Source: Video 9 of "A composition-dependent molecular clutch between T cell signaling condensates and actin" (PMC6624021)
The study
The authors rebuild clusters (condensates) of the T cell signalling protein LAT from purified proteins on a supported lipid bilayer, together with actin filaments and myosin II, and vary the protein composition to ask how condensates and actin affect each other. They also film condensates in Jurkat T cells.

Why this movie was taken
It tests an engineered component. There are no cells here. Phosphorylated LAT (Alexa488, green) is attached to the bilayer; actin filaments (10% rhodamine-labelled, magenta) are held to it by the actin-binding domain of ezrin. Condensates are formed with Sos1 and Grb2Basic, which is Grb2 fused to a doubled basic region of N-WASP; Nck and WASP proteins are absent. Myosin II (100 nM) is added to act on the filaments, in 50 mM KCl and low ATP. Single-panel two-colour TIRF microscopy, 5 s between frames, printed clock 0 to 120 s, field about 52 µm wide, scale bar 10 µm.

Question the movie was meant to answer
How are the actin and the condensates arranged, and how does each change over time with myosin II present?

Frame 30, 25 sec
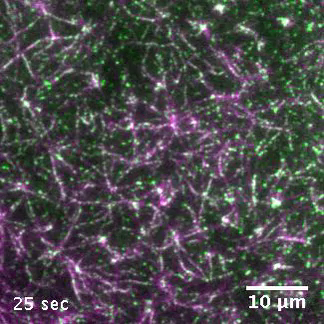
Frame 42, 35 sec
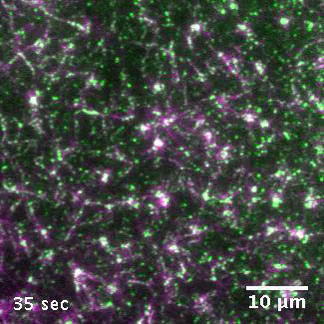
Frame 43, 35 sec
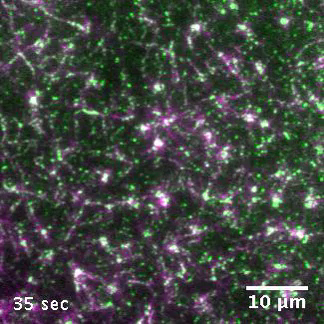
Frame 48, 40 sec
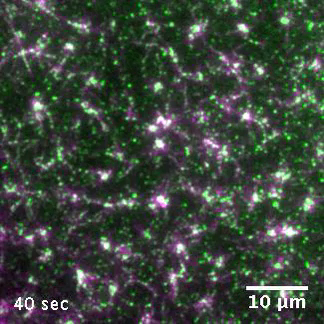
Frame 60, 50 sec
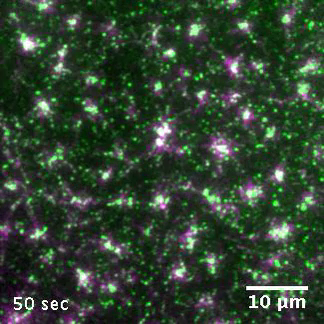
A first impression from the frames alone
A compact actin spot stays beside LAT, poor in LAT and still bright, for over a minute. Seen: a node in this position is strongly actin-dominated at 15 to 20 s. From about 45 to 120 s a small bright actin spot sits against one side of a LAT cluster and neither mixes with it nor disperses. It stays conspicuous while actin fades in many other asters, so a uniform bleaching rate is unlikely to explain all of that fading. Inference: very densely packed actin may exclude LAT condensates, or its Grb2Basic sites may be unavailable. The spot could also be a protein aggregate or a myosin-rich actin core. It suggests that filament packing, not just the presence of actin, decides whether LAT can enter.

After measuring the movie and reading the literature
One lasting actin speck, possibly a preformed lump
One actin-dye speck out of about 60 actin cores stays apart from the LAT droplets, but it was already a very bright point at the first time point and may be a preformed lump, and the other equally bright cores give no sign that tightly packed actin keeps LAT out.

When myosin pulls the actin into asters, condensates carrying Grb2Basic gather at the same centres. Below the central aster one compact actin-dye spot sits against LAT droplets without mixing. It is real, but it is a single object: one of about 60 cores in one field. From 40 to 120 s it stays within about half a micrometre, and from 60 s it is the most red-dominant object in the field. Its green signal is about twice background, so it is LAT-poor relative to actin, not empty.

Two corrections matter. First, a clipped bright red point is already there at 0 s, the highest red peak of 448, displaced by up to about 1 µm at 25 to 35 s and then back. Of the 30 brightest early peaks, only this one ends strongly red-dominant. Second, it is clipped throughout, so its steady peak says nothing about bleaching. Its unclipped surround does not fade (ratio 1.05 to 1.09) while 60 other cores have a median of 0.68, but 4 to 8 of those 60 fade as little.

The proposed lesson, that tight packing keeps LAT out, fails its nearest test. At 40 s, 27 of 27 other cores nearly as red are LAT-rich; at 60 s, 5 of 5. In Videos 4 and 5, several compositions place LAT in the dense aster centre and actin at the rim. Clipping leaves open that this spot alone is far denser.

I favour a preformed rhodamine-rich lump, at only about 50%. Against it: at 0 to 25 s the spot is no sharper than a few dozen other nodes, becoming the sharpest only from 55 s; it lies on a real node; its identity through 25 to 40 s is inferred. A dense actin or actin-myosin knot is the main rival (about 30%). Cause and composition are untested, because myosin and Grb2Basic were unlabelled.

The paper shows this field. Fig 5B, Grb2Basic row, is by its layout a crop of the same scene, where the spot is only a small pale-pink patch, less bright than the central aster. Part of its prominence in the movie is therefore display scaling. The text passages read do not discuss it, and the assay Methods describe no step to clear actin aggregates. The nearest other paper opened, PMC5429089, describes stable actomyosin clusters on bilayers without this exclusion in the passages read. Unclipped raw data from before myosin addition, with labelled myosin, would settle it. Interest is low.

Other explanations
1) Dense, stable actin or actin-myosin knot grown from a bright node, LAT droplets lying beside it: about 30%. For: lies on a node at 0 s, not unusually sharp until about 45-55 s, moves with the network. Against: 29 of 30 other bright nodes do not do this. Myosin unlabelled, so untested.
2) Dense packing excludes LAT (the first reader's idea): about 6%. For: green in the spot is below neighbouring droplets. Against: every other core nearly as red is LAT-rich (27 of 27 at 40 s, green 193-249 against 134; 5 of 5 at 60 s, 231-249 against 127; 3 of 3 at 80 s; 1 of 1 at 100 s; none comparable at 120 s); red and green correlate positively across cores (r 0.75 at 40 s falling to 0.18 at 120 s). In Video 4 N-WASP and WASP and Video 5 Neutral panels, LAT fills aster centres with actin at the rim. Limit: clipping hides how dense the spot is, so exclusion at higher density is not ruled out.
3) Grb2Basic or its actin sites unavailable locally: about 5%; untestable here.
4) Mainly display scaling, clipping and compression acting on an ordinary core: about 9%. For: clipped throughout; modest in Fig 5B. Against: present in distinct images over 80 s and alone in rank.

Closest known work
Nearest: PMC6624021 (source; opened, passages, Methods, Figs 2, 3, 5 and supplements). Same field shown in Fig 5B; composition decides how much LAT enters asters. Left as new: only that one core of about 60 stays LAT-poor for over a minute, which is not interpreted there.
PMC5429089 (opened, passages): myosin contracts membrane-tethered actin into stable actomyosin clusters that deform and move lipid domains; lipid phases instead of LAT condensates, and no exclusion from a dense core in the passages read.
PMC12305204 (opening only, not opened): uneven rhodamine-phalloidin labelling, so dye brightness need not equal filament density; different label.
PMC8586027 (opening only, not opened): dense cortex limits myosin entry sterically; an analogy, in cells.
PMC11648614, PMC9361016 (openings only, not opened): condensates with actin on bilayers; nothing matching in what was shown.

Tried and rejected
Clipped-pixel Gaussian fit for the true peak: width often at its bound, not used. R-G Gaussian size: unstable, rough only. Fixed-position trace: misleading at 25-35 s because the spot moves. Local-sharpness test for a distinct lump at 0 s: came out against (rank 12-39), and lowered the lump from 65% to 50%. Automatic scan of Videos 4 and 5 for persistent red spots: cannot tell a lump from LAT-poor asters, not counted. First ranking script crashed, redone in a check. Searches for exclusion from dense actomyosin cores: no direct match.

